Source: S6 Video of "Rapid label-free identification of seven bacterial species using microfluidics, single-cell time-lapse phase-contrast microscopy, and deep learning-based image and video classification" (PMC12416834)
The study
The authors film single bacterial cells in the narrow traps of a microfluidic "mother machine" by phase contrast and train neural networks on the images and videos to classify seven species. A trap (about 1.5 µm wide) holds one column of cells. Its closed-off end, at the top, has a physical stop protruding from the side wall that holds cells but lets fluid pass; the other end opens to a channel.

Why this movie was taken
It illustrates the image-resolution tests. It shows one trap with live Proteus mirabilis (Gram-negative rods, lab strain ATCC 29906), unstained. All 28 columns are the same trap at the same time, Lánczos-downsampled from left to right; the number above each is the crop width in pixels (52 to 3). They are not different traps or treatments. Colour is the Viridis map of grey phase-contrast intensity (purple low, yellow high), not fluorescence. There are 35 frames; the dataset was imaged every 2 min. No clock or scale bar; which experiment is not stated.

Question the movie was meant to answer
What can be seen of the cells in the trap over time, and how does this depend on pixel resolution?

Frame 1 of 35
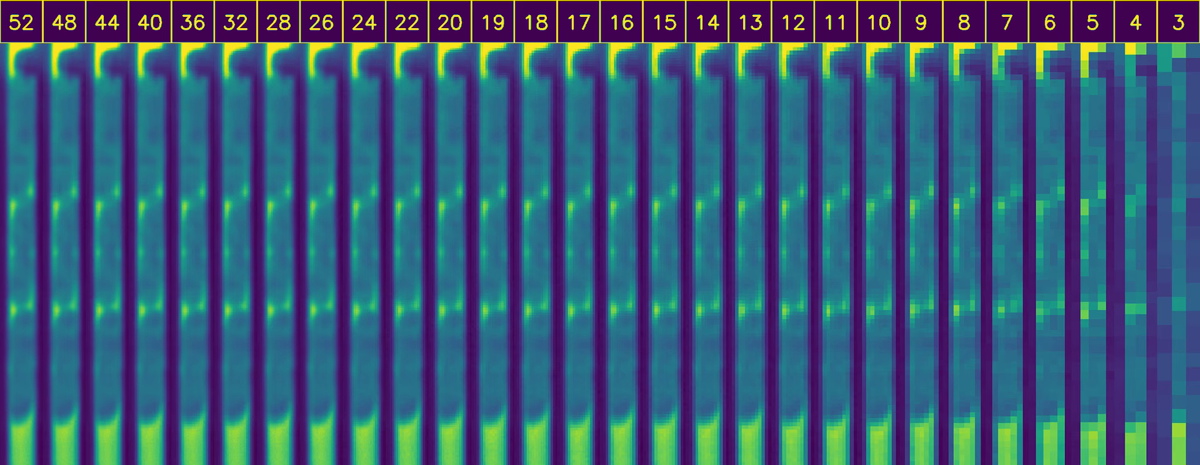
A single file of *Proteus mirabilis* rods fills this trap, held at the closed end by the stop while medium reaches them from the channel. In growing rods generally, new wall is inserted along the sides, FtsZ marks mid-cell, and the envelope constricts there to make two daughters. Because the stop blocks one way, growth should push the column toward the open end. The film will test how much of this growth and division, which carries species information, survives as pixels are lost.

There appear to be three cells of similar length, each roughly four times as long as wide. Their dense cytoplasm looks darker in phase contrast than the medium beyond the last cell's rounded pole. Where two cells abut, their curved poles leave small wedges of medium against the walls, seen as paired bright spots; the upper junction is oblique. The middle cell has a fainter pair halfway along its length, probably an early division constriction, though one frame cannot prove it.

That mid-cell sign coarsens with downsampling, but its stronger notch can still be picked out at 6 and 5 pixels of width; it is lost at 4. The junctions persist at 4, and at 3 they are only faint blocks beside the strong boundary between cells and medium.

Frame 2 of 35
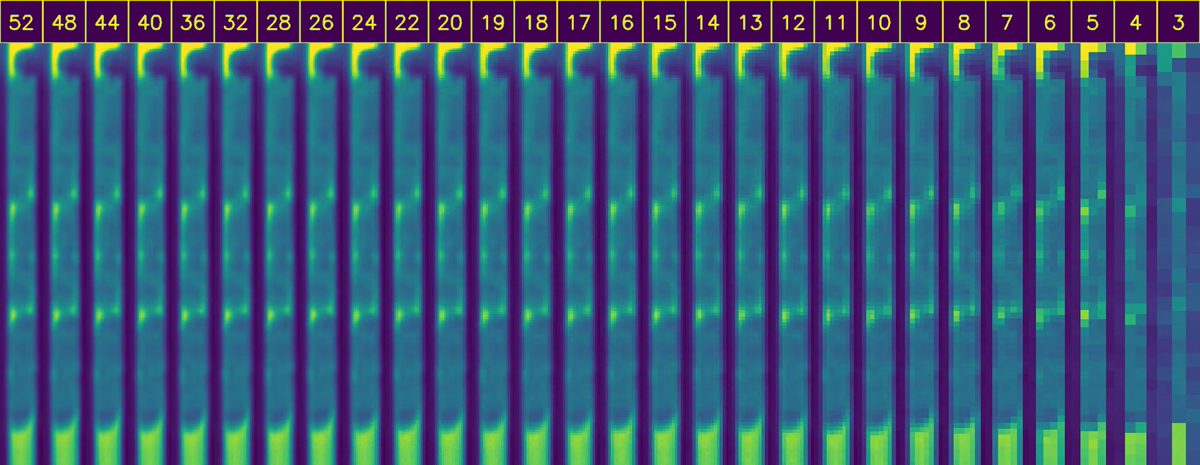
The cells elongate, and the column pushes toward the open end. The stop and walls stay put, so this is growth rather than drift: the upper junction shifts slightly, the lower one a little more, and the free pole furthest. That cumulative shift is expected if all three rods lengthen, each displacing the cells beyond it. The column gains roughly 2–3% in what should be 2 min, though one interval is too short for a reliable growth rate. Turgor-driven stretching with wall insertion along the flanks is the probable mechanism.

The middle cell carries its mid-cell pair of bright notches along with it, which favours a real septation site over a mark on the trap wall; it has not clearly deepened. The outermost cell now hints at a similar, much fainter pair near its middle, still tentative.

The advance is smaller than one pixel in the coarsest copy, where the cell–medium boundary barely changes.

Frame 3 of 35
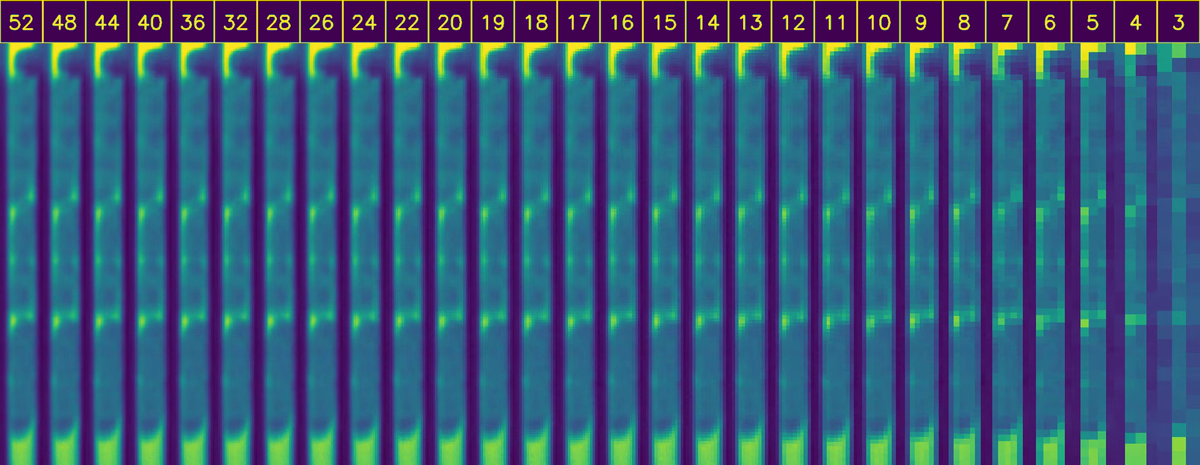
The rods keep elongating at about the same pace: the column gains another 2–3% in what should be 2 min. Displacement again builds up away from the stop, from a few pixels at the upper junction to more at the lower one and most at the free pole. This second matching step supports growth along the whole column, rather than sliding.

The middle cell's mid-cell notches move with it and stay at its centre without clearly deepening, so any constriction is slow on this timescale. The outermost cell's faint mark also moves outward with that cell, making a wall defect less likely, though it remains too weak to call a septum. The lower junction shows a more continuous bright band between its wedges, perhaps because the two poles are rounding apart, but it could be a small focus change.

At 3 pixels wide, the cell–medium boundary now steps outward, so smooth growth survives there only as an occasional jump.

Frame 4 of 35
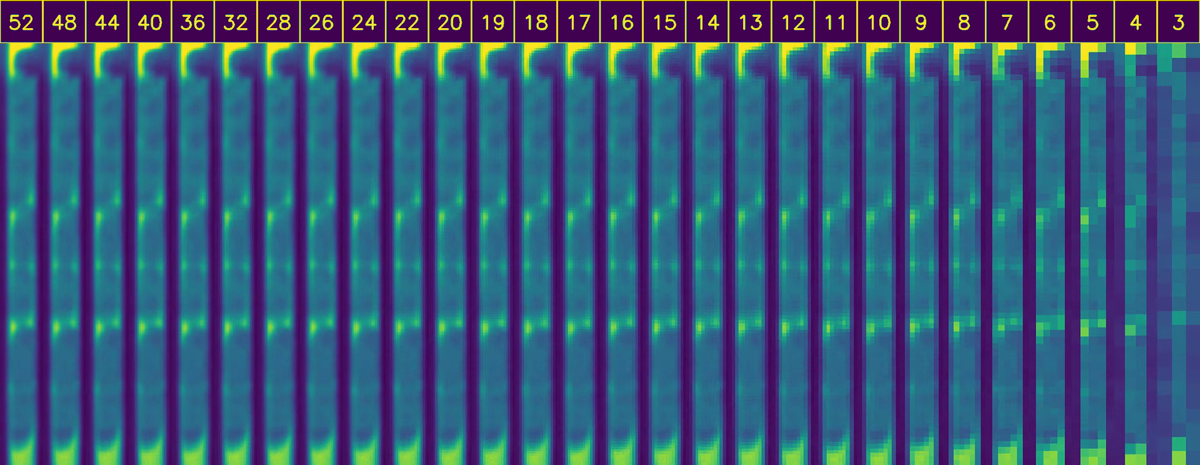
The rods continue to lengthen and the column extends again by about 2–3%, the third interval in a row at roughly this pace. The innermost cell gains about 3% and the middle cell a little over 2%, and the free pole moves furthest, so every cell still appears to be adding length. The outermost pole is nearing the edge of the view.

The middle cell's mid-cell notches move by an amount between those of its two junctions, as expected if both halves elongate. The weaker notch is now easier to see and a faint band seems to join the pair. Probably FtsZ-guided septal wall synthesis is beginning to draw the envelope inward, but the change is small enough to need confirmation. The outermost cell's mark remains too weak to call. The lower junction's band has not clearly strengthened, leaving pole rounding unproven.

At 4 pixels wide, the lower junction jumps outward one pixel; at 3, only the cell–medium boundary steps clearly.

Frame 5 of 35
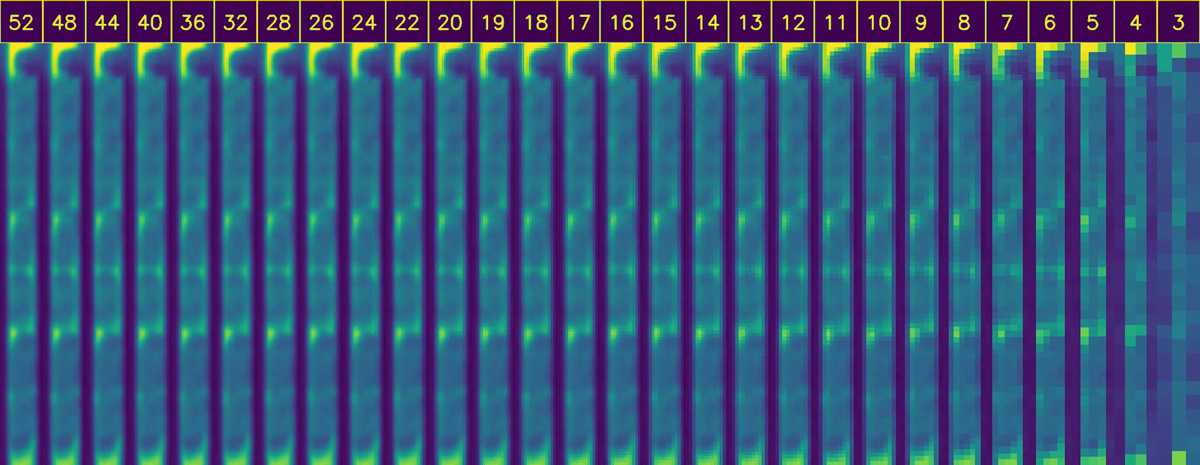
The middle cell is now probably constricting at its centre. The mid-cell band across it is clearer and more continuous than one frame ago, and its weaker notch has brightened. Over the same interval the wedges on that side of both junctions dimmed, so a uniform contrast or focus change is a poor explanation. The likely process is inward growth of septal wall, letting medium fill a deepening furrow. The cytoplasm still looks continuous on either side, so separation is not shown.

Elongation continues at a similar 2–3% per interval: the upper junction, mid-cell band, lower junction and free pole shift outward by progressively more. The cell therefore keeps lengthening while it constricts. The outermost cell's central mark moves with it but stays faint, so that cell probably lags in its division cycle.

The division site still shows at 5 pixels wide. At 4 it weakens, depending on where it falls on the pixel grid.

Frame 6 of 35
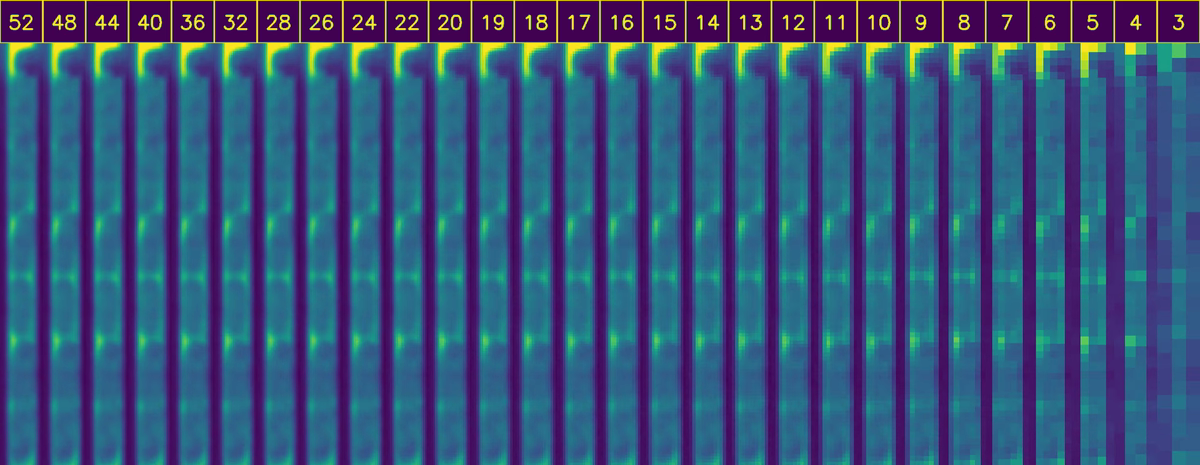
The middle cell keeps constricting while the whole column elongates. Its mid-cell band now crosses the cell more evenly, and brightens slightly while the wedges at the lower junction lose about a third of their contrast, so a general contrast change still explains it poorly. Septal wall synthesis is probably continuing, but the step is small and separation is not shown.

The upper junction, lower junction and the outermost cell's central mark move outward by progressively more, roughly 3% growth at a similar pace. That mark is still faint, though a weak band may now join its two sides; this would fit an early division site in a cell lagging behind the middle one.

The outermost pole has nearly left the view, so column length can no longer be followed directly. At 3 pixels wide the cell–medium boundary is lost with it, whereas at 4 the middle cell's division site reappears, showing again how much detection depends on pixel alignment.

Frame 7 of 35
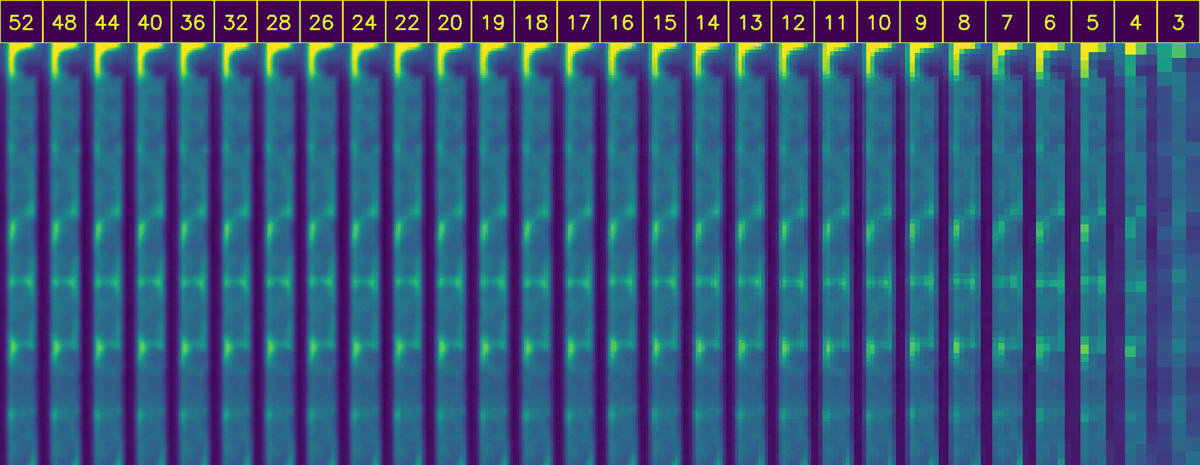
The middle cell continues to constrict as all three rods lengthen. Its mid-cell band is sharper and brighter in the finer copies, with strong notches at both walls, so the furrow is probably closing in from both sides as septal wall is laid down. The two halves still move as one unit, and nothing shows that the cytoplasm has been divided.

The upper junction, mid-cell band, lower junction and the outermost cell's central mark move outward by progressively more, which fits the earlier pace of 2–3%. That mark's notch at one wall is a little clearer, supporting an early division site. The innermost cell may also carry a very faint mark near its middle, so all three could be in the division cycle at different stages; this is tentative.

At 4 pixels wide the middle cell's band hardly changes even as it brightens in finer copies, so brightness there cannot track constriction.

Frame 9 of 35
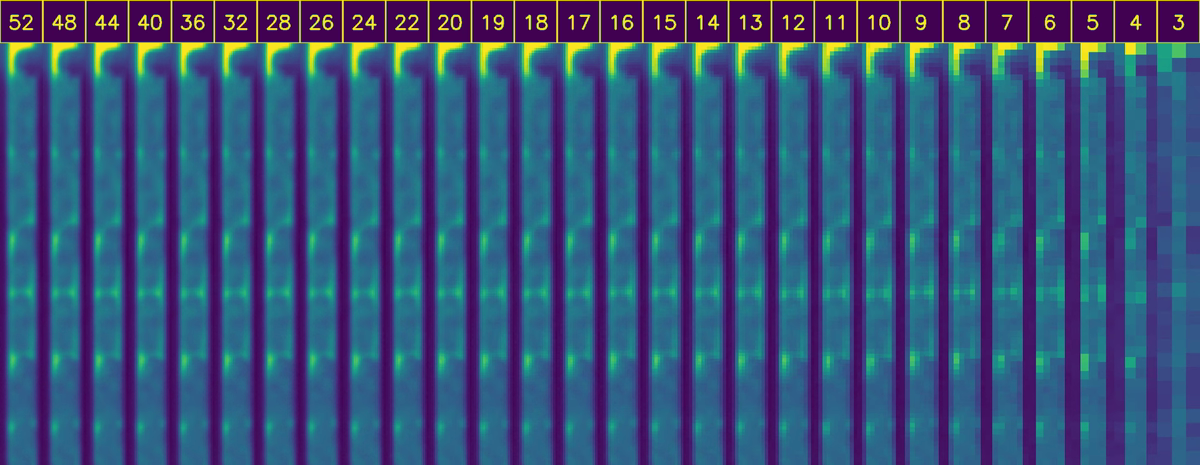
All three rods now appear to have a division site at mid-cell, while the column keeps elongating. The innermost cell's mark, tentative before, now shows as a faint pair of notches. It has moved outward roughly half as far as the upper junction, as a site at the centre of a lengthening cell should. The outermost cell's notch has also brightened a little. The cells are therefore probably at staggered stages of septation, with the middle one ahead.

Growth is uneven along the column. The innermost cell gains about 7% over these 4 min, but the middle cell gains only about 1% and does not lengthen at all in the first interval, when its two junctions and division site shift outward together. That pause coincides with its constriction, but it may be mechanical, such as brief compression or tilting in the trap; one short episode cannot tell these apart.

In the middle cell, the notches flare slightly along the walls and the band between them dims a little. The envelope is probably beginning to curve into two new poles, but separation is still not shown.

The innermost notches fade in the coarser copies before the middle cell's band. At 4 pixels that band brightens and then dims within these 4 min, without a matching change in the finest copy.

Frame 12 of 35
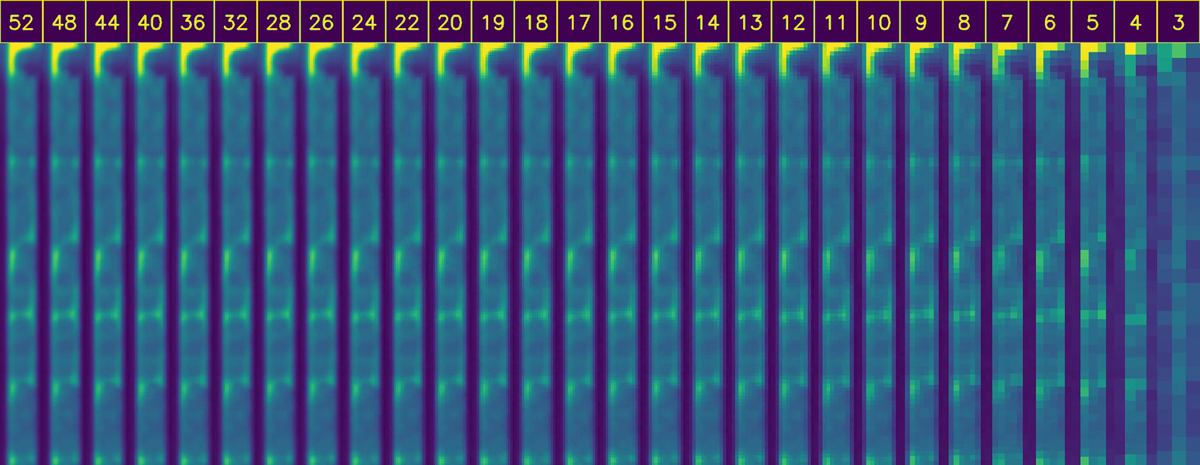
The innermost cell is now probably constricting as well: its faint pair of mid-cell notches has become a thin band across the cell. The band moves outward roughly half as far as the upper junction, so the septum stays central as both halves lengthen.

The middle cell's site changes more in shape than in brightness. Its band, level before, tilts slightly, and the notches spread along opposite walls, resembling the oblique junctions between separate cells. Septal wall is probably being remodelled into two new poles, though phase contrast cannot show whether the cytoplasm is sealed.

Growth averages about 3% per frame: the innermost cell gains about 11% over three frames and the middle cell about 8%, so the middle cell's earlier pause was short. If frames are 2 min apart, that means doubling in roughly 45 min. The outermost cell's division site has been pushed to the edge of the view.

The innermost band now survives to about 5–7 pixels, so a more advanced septum tolerates more downsampling. At 4, the middle band and the lower junction remain visible, but the innermost band is still missing.

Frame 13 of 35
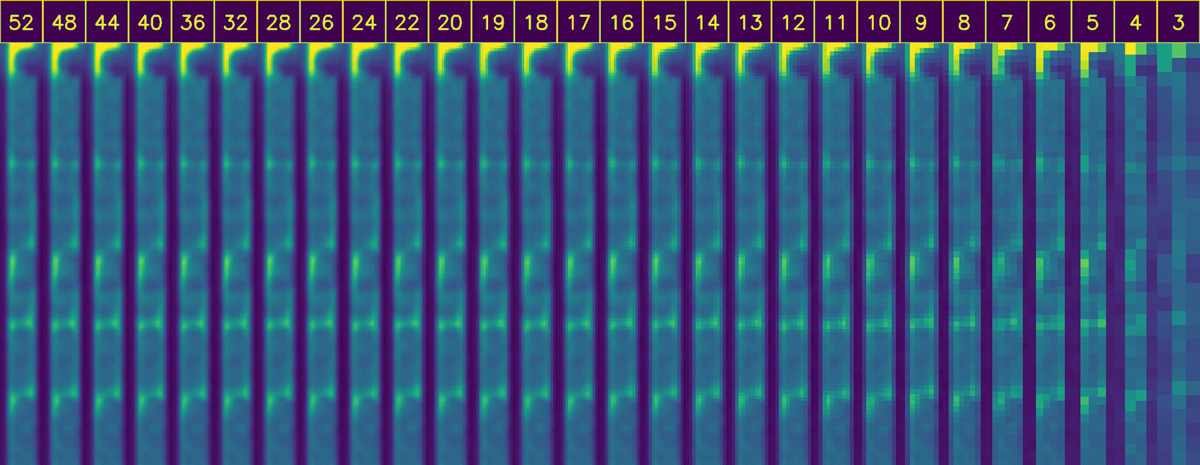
The column lengthens a little faster in this interval, by about 4%, so constriction in the innermost and middle cells is not slowing elongation. The innermost cell gains about 3.5% and the middle cell nearly 5%, with the shift growing steadily from the innermost septal band to the lower junction. The outermost cell's division site should have moved further still and has left the view, so its separation cannot be followed here.

The middle cell's band is slightly brighter, but so are the wedges at the lower junction, so this step alone does not show deeper constriction. Its tilt has not increased either, which weakens my reading of it as pole remodelling. The two halves remain closely apposed; septal wall synthesis probably continues too slowly to resolve in one interval. The innermost band is only slightly clearer.

At 4 pixels wide, the lower junction brightens while the middle band spreads over two rows and dims, although the finest copy shows it brightening; this is sampling, not a change in the septum.

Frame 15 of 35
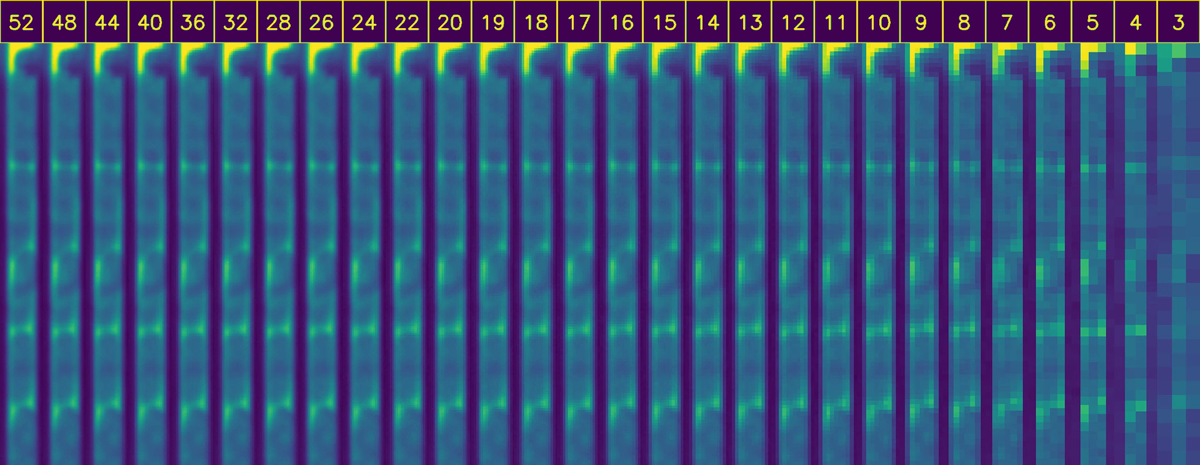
The innermost cell's septum is probably deepening: its mid-cell band is brighter and more even from wall to wall, while one bright wedge at the upper junction dims, so a general contrast gain is a poor explanation.

The column advances only about half as far as its earlier pace predicts. It first slips slightly back toward the stop, then moves outward at a normal step. The trap itself stays in place, so the cells move rather than the view. The middle cell nevertheless lengthens by roughly 5% over these 4 min, so its wall growth did not pause. In the backward step the upper junction retreats further than the innermost septum, so the outer half of the innermost cell becomes briefly shorter; settling against the stop alone would have moved both equally. That cell was probably compressed or tilted a little as its oblique pole slid past the middle cell's. My doubling estimate from frame 12 is therefore less secure, because displacement mixes growth with sliding.

The middle cell's septal band keeps its slight tilt without clearly changing, and separation is still unproven.

The innermost band now appears at 5 and 4 pixels wide, aided by both its stronger contrast and pixel alignment.

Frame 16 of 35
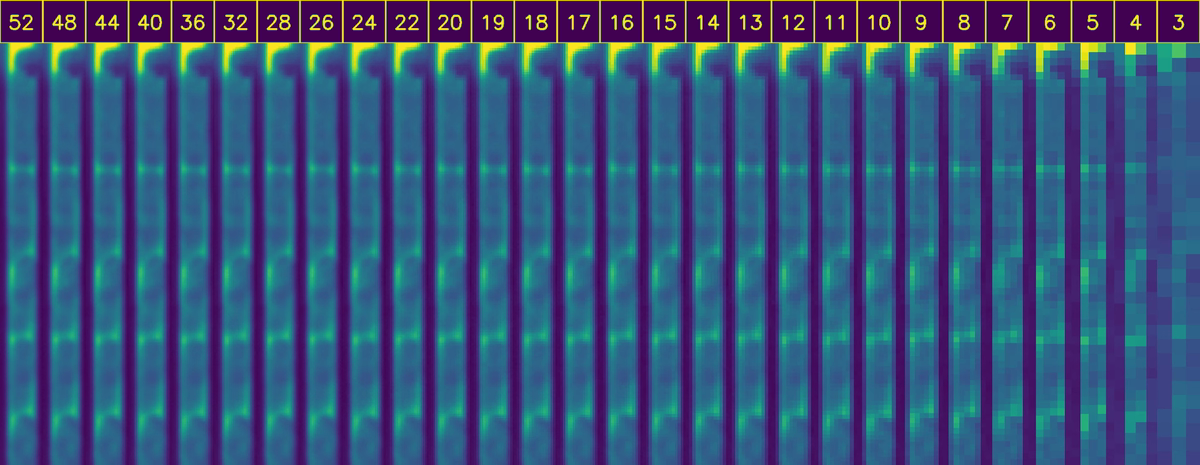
The column is back to growing at its earlier pace, so the stall before frame 15 did not reflect lasting growth arrest. The innermost septal band, upper junction, middle band and lower junction shift outward by progressively more. The innermost cell gains about 3% and the middle cell a little over 2%, and this graded shift again points to lengthening rather than sliding. A brief mechanical settling of the innermost cell remains the likelier cause of that stall.

The middle cell's band looks a little more tilted, with its notches slightly offset along opposite walls, but not brighter. The nascent poles may be starting to fit past each other as the septum is remodelled; one step is not enough to revive that reading, and separation is still unproven. The innermost septum is essentially unchanged.

At 4 pixels wide the middle band weakens somewhat, and the finest copy dims slightly too, so coarse sampling is not the whole explanation.

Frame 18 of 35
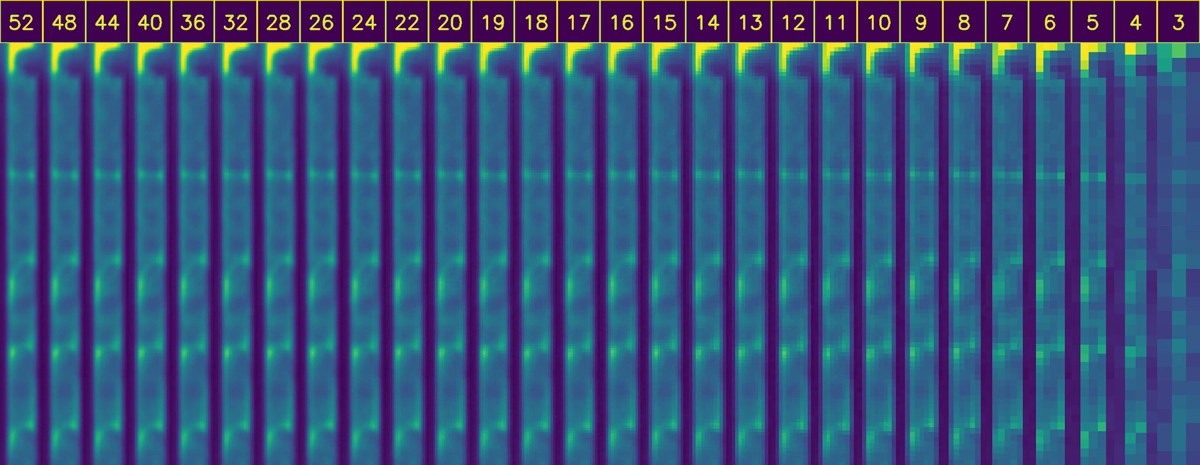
The middle cell is probably remodelling its septum into two new poles. Its mid-cell band tilts further in each of these two intervals, while the outer notch has brightened and spread along the wall, leaving a medium-filled wedge like those at the older junctions. At the same time the centre of the band loses about a third of its contrast, so the once level, hourglass-like site is becoming an oblique junction. This revives the pole-remodelling reading, although phase contrast still cannot prove separation.

The column keeps growing. The innermost cell gains about 5–6% over 4 min; the middle cell gains about 3%, almost all of it in the second interval, too small a shortfall to call lasting slowing. The innermost septum stays straight and thin, so it still lags.

Regularly spaced darker patches travel with the innermost cell's outer half. They could be ribosome-rich cytoplasm between less dense nucleoids, but without a DNA stain this is a guess.

At 6–5 pixels wide, the tilted band survives only as offset blocks, so pole shape is lost before the division site itself.

